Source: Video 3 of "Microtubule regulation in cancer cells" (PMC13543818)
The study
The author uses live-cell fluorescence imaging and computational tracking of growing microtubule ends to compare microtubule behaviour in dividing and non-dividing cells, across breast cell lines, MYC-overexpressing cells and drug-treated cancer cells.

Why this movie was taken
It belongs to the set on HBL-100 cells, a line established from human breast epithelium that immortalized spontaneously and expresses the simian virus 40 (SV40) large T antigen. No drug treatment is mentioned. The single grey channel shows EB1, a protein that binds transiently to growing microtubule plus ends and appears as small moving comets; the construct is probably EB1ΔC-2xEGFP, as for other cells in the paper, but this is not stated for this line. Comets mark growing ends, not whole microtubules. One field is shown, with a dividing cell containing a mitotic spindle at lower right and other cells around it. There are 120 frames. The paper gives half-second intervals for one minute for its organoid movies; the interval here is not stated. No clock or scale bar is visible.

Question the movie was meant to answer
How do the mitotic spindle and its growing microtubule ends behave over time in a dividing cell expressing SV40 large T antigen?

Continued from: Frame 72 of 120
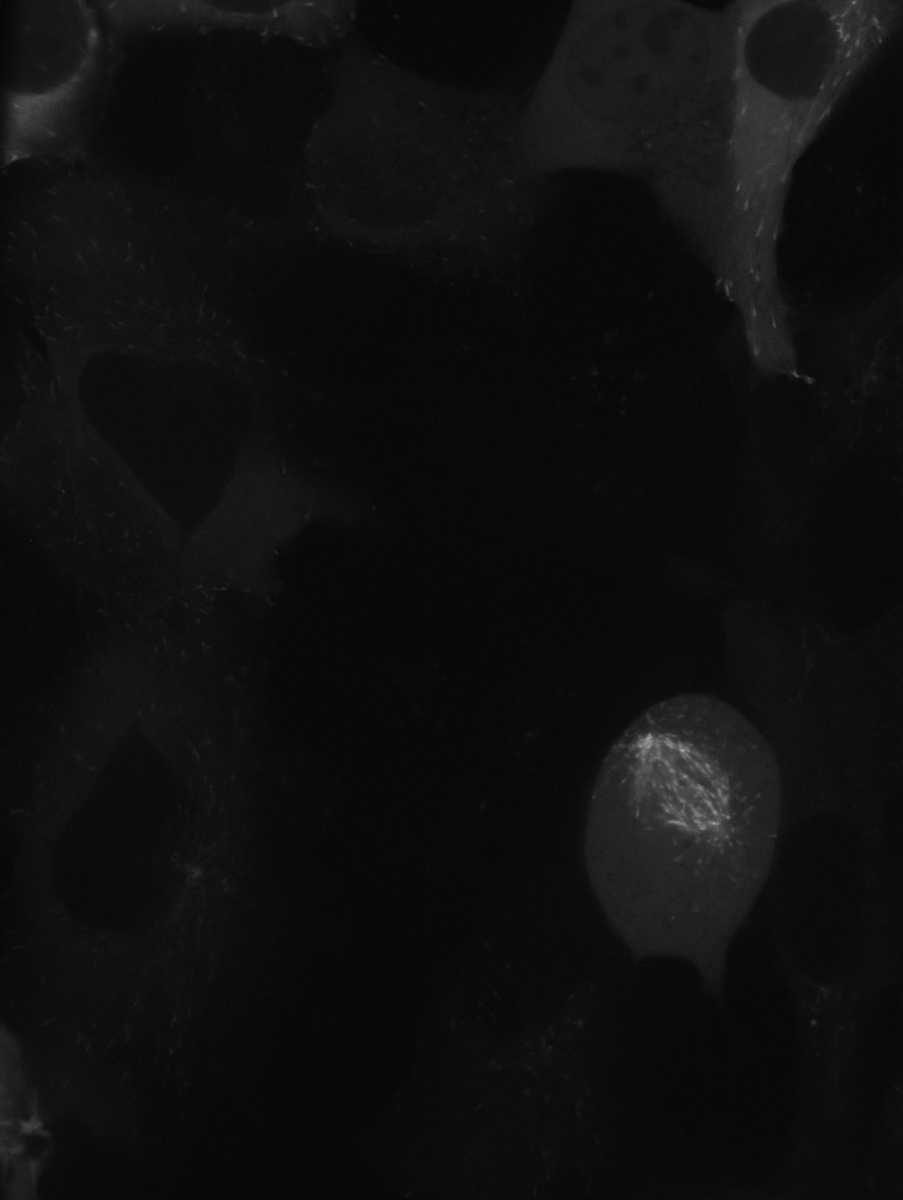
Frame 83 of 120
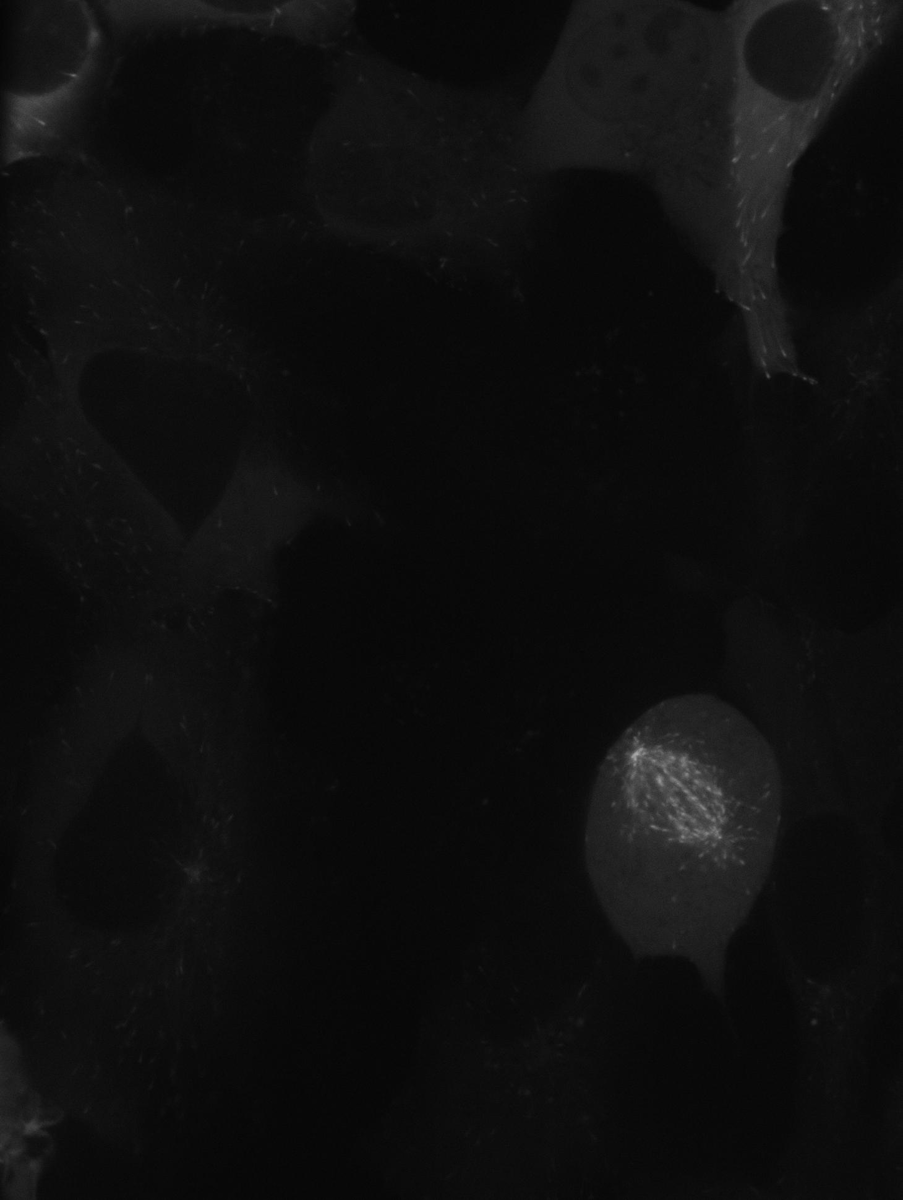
The spindle stops turning toward the long axis and instead slides back toward the middle of the cell, while its axis stays a little over 40 degrees from the long axis. The pole nearer the tapering end makes most of its move early. The pole in the broad end first edges toward its side cortex, then backs along it, retracing part of its recent path. The net shift is about a tenth of the spindle's length, with only a few degrees of reversed turn, too little to call another swing yet.

This partly undoes the earlier drift into the broad end, so position is fluctuating as well as orientation. Isolated comets reach deep toward the tapering end, where long microtubules could draw the spindle back by dynein in the cytoplasm or at the cortex; pushing from the nearby broad-end cortex would act the same way.

The second pole has regained a clear astral fan, which supports a passing tilt or comet turnover over lasting loss of growth there. The open side of the barrel holds some comets again but stays dimmer than the rest, so that flank probably still lies partly out of focus. Pole spacing rises by a few percent at most, with no anaphase elongation.

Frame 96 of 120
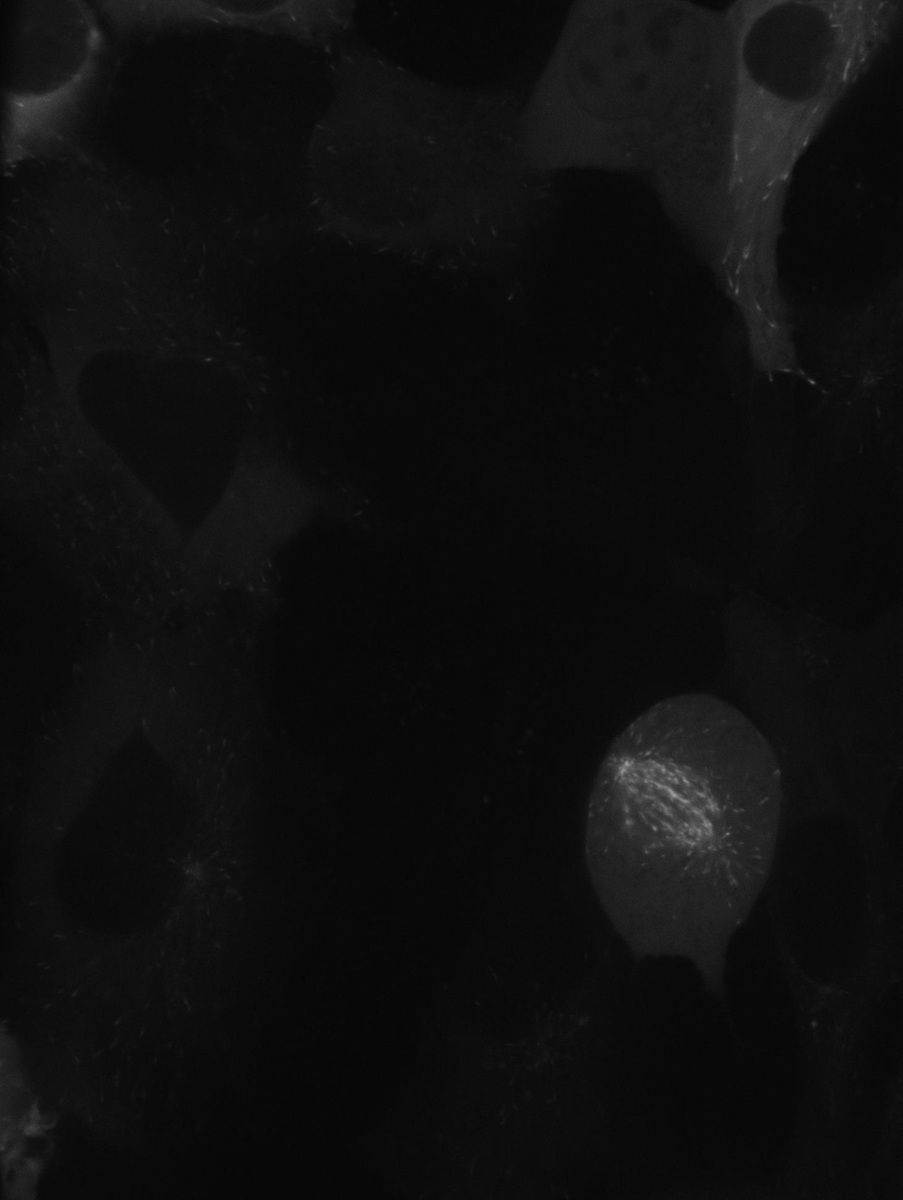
The spindle keeps drifting toward the middle of the cell while its axis tips back toward the cell's short dimension, by about 6 or 7 degrees to about 50 degrees from the long axis. The pole in the broad end does most of this, sliding back along its side cortex at a nearly constant small distance, mostly before frame 92. Its partner shifts toward the tapering end at first, then retreats a little, so the two poles again move unequally.

Short comets bridge the narrow gap beside the first pole, where dynein could be reeling it along. The second pole now sends out a broader astral fan, some ends reaching the side cortex and others growing toward the tapering end. That reach could help draw the spindle inward, though more comets lying in focus would look similar.

Comets form gently bowed tracks through a continuous barrel, as expected of bundled fibres converging on two poles. Pole spacing shows no sustained increase in this interval, so anaphase elongation has still not begun.

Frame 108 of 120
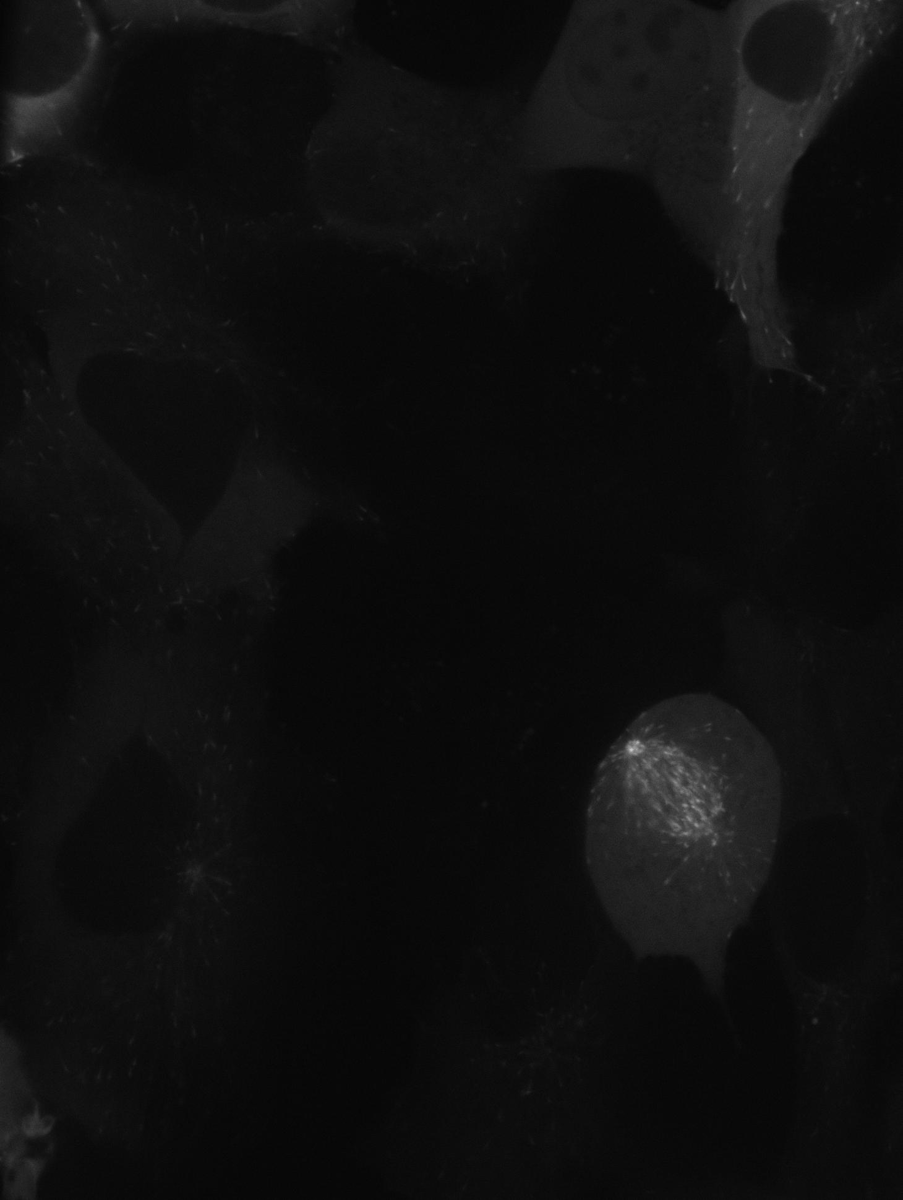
The spindle swings toward the cell's long axis for a third time, undoing the slight backward tip I saw at frame 96 and ending its drift toward the middle. After a brief hold, the axis turns steadily by roughly 10 degrees, to about 40 degrees from the long axis. The pole in the broad end does nearly all of this, sliding along its cortex toward the rounded tip, while its partner stays almost in place.

Comets line the side cortex behind the moving pole, and a few point ahead of it. Microtubules growing against the cortex could push from behind, or cortical dynein could reel the aster forward; EB1 shows contact and growth, not which force wins.

That pole has condensed into a compact cluster of EB1 spots, probably many new ends leaving one centrosome, or the centrosome coming into focus. The other end of the barrel looks blunter, which also suits a slight tilt. Pole spacing is nearly unchanged, so anaphase elongation has not begun.

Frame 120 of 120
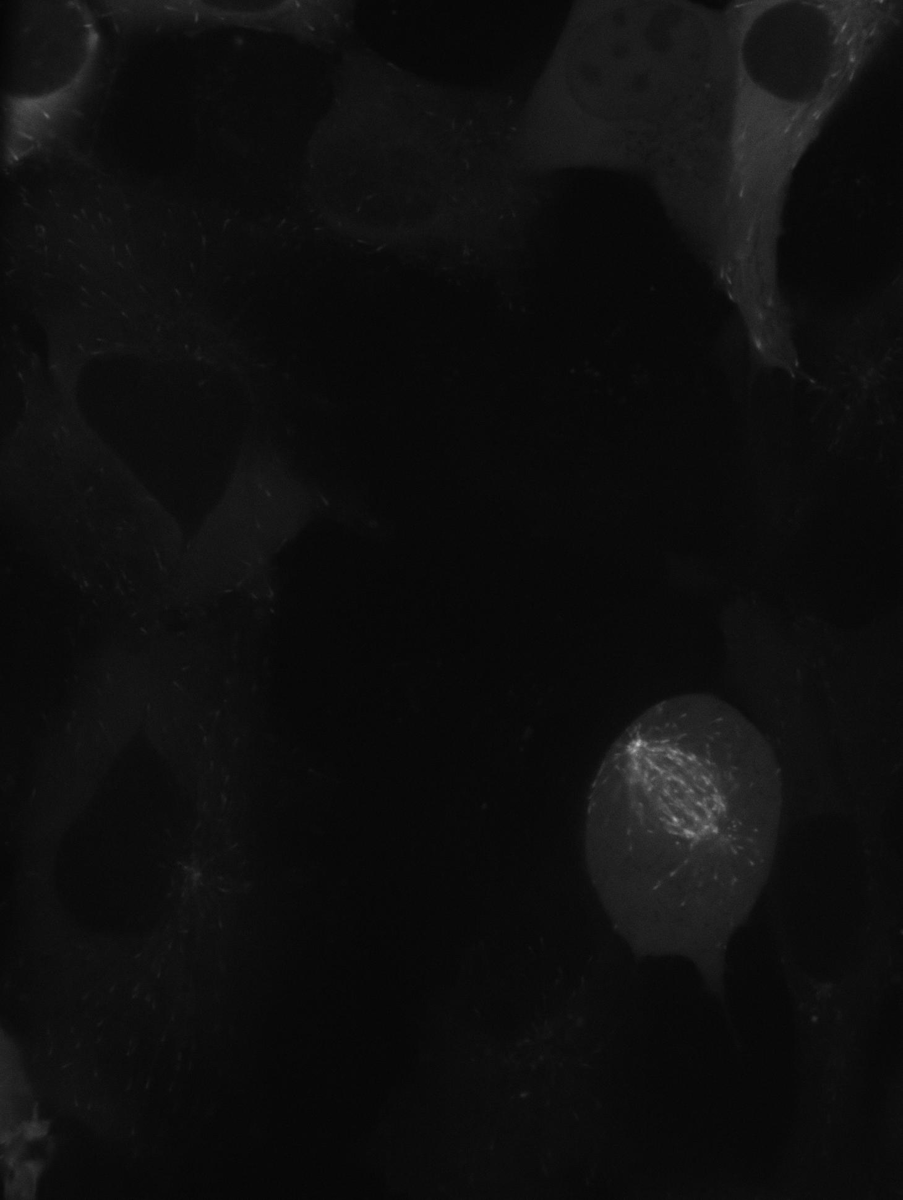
The spindle holds its new orientation for the rest of the movie, staying near 40 degrees from the cell's long axis, with only a slight shift toward the broad end. Forces on the two asters are probably close to balance, but earlier pauses gave way to new swings, so this need not be final alignment. The axis came closest to the long axis about every 40 frames, near frames 33, 73 and 114, and the early swings shrank, so the rocking looks damped.

The compact EB1 cluster at the broad-end pole resolves by about frame 114 into a smaller point with radiating comets, so it was a passing burst of new ends or a focus change rather than lasting pole growth. From the other pole, successive comets follow one track in single file toward the tapering end, as if microtubules grow in turn along a shared bundle. Comets within the barrel trace clearer bowed fibres, with gaps that could hold chromosomes.

Pole spacing ends about a tenth longer than at the start, with one pole too blunt to place exactly and no parting of the half-spindles, so the cell ends the movie before anaphase. This spindle stayed bipolar while its ends turned over and its axis rocked; one cell cannot show what large T contributes.

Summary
The dividing cell holds a bipolar spindle together while its microtubules keep turning over. EB1 comets, marking growing plus ends, are replaced continually, yet both poles and the barrel persist in all 120 frames. Pole spacing rises slowly by 10 to 15%, but one pole is blunt late on and the length of the barrel shows no steady rise. The half-spindles never part, so anaphase does not begin.

The spindle also rocks, in a fairly regular rhythm. Its axis starts about 70 degrees from the cell's long axis, holds until about frame 11, turns fastest around frames 16–23 and reaches roughly 30 degrees by frame 33. It swings back to about 60 degrees by frames 50–57, returns to 40 by frame 72, slips to 50 by frame 96, and stays near 40 from frame 108 to the end. Closest approaches come about every 40 frames, and the swings shrink from about 40 degrees to about 10, like a damped oscillation. Its centre moves toward the broad end, with a partial return between frames 72 and 96.

Astral comets reach the cortex throughout. Cortical dynein pulling, microtubule pushing or both probably drive the swings. The frame interval is unstated, so I cannot give real times or speeds.

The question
Partly answered. In this HBL-100 cell the spindle remains bipolar and close to its starting length while its growing ends turn over, as frames 1, 23, 57, 83 and 120 show. Its position and orientation are not constant: frames 11–33 show the first rotation, 33–57 the reversal, and 57–72 and 96–108 later turns.

Tracked astral comets mostly grow outward from the poles, typically by 1.5 to 2% of the spindle's length per frame. Comets in interphase neighbours move about a third farther per frame, but astral ends growing out of the focal plane would look slow, so this difference is tentative. Comets inside the barrel are too crowded to follow. Chromosomes are unlabelled and anaphase is not reached, so segregation accuracy is unknown. With one cell and no comparison lacking large T, nothing here can be attributed to large T. Spindles in two other movies of the study (Videos 1 and 2) also change orientation, so rocking is not peculiar to this cell.

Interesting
The spindle's rocking is damped and unequal between poles: the broad-end pole makes most turns, although its partner travels farther during frames 33–57. In the fastest turn (frames 16–23) the leading pole outpaces typical astral comets by about one and a half times, which favours pulling over steady growth-driven pushing. In HeLa cells control metaphase spindles move little, while those with excess cortical NuMA and dynein oscillate extensively (PMC6599018), so strong or patchy cortical dynein is a plausible cause here. The motion is clear; its cause is a guess. Imaging NuMA and dynein, cutting astral microtubules by laser, and comparing p53- or large-T-altered cells would test it.

The spindle settles in the broad end, away from the tapering extension, in a cell that never fully rounds (frames 57–120). Remaining adhesions may bias cortical forces. Confidence is moderate for position, low for cause. Adhesive micropatterns or softened actin cortex would test it.

One interphase neighbour carries EB1 signal in its nucleus at 95 to 100% of its cytoplasmic level, with dark nucleoli and few comets, from the first frame to the last, while two other measured nuclei hold about a third of theirs. It might be in a different cell-cycle state or carry reporter fragments small enough to enter. Confidence is high for the pattern, low for its meaning. Cell-cycle reporters, endogenous EB1 staining and a reporter immunoblot would help.

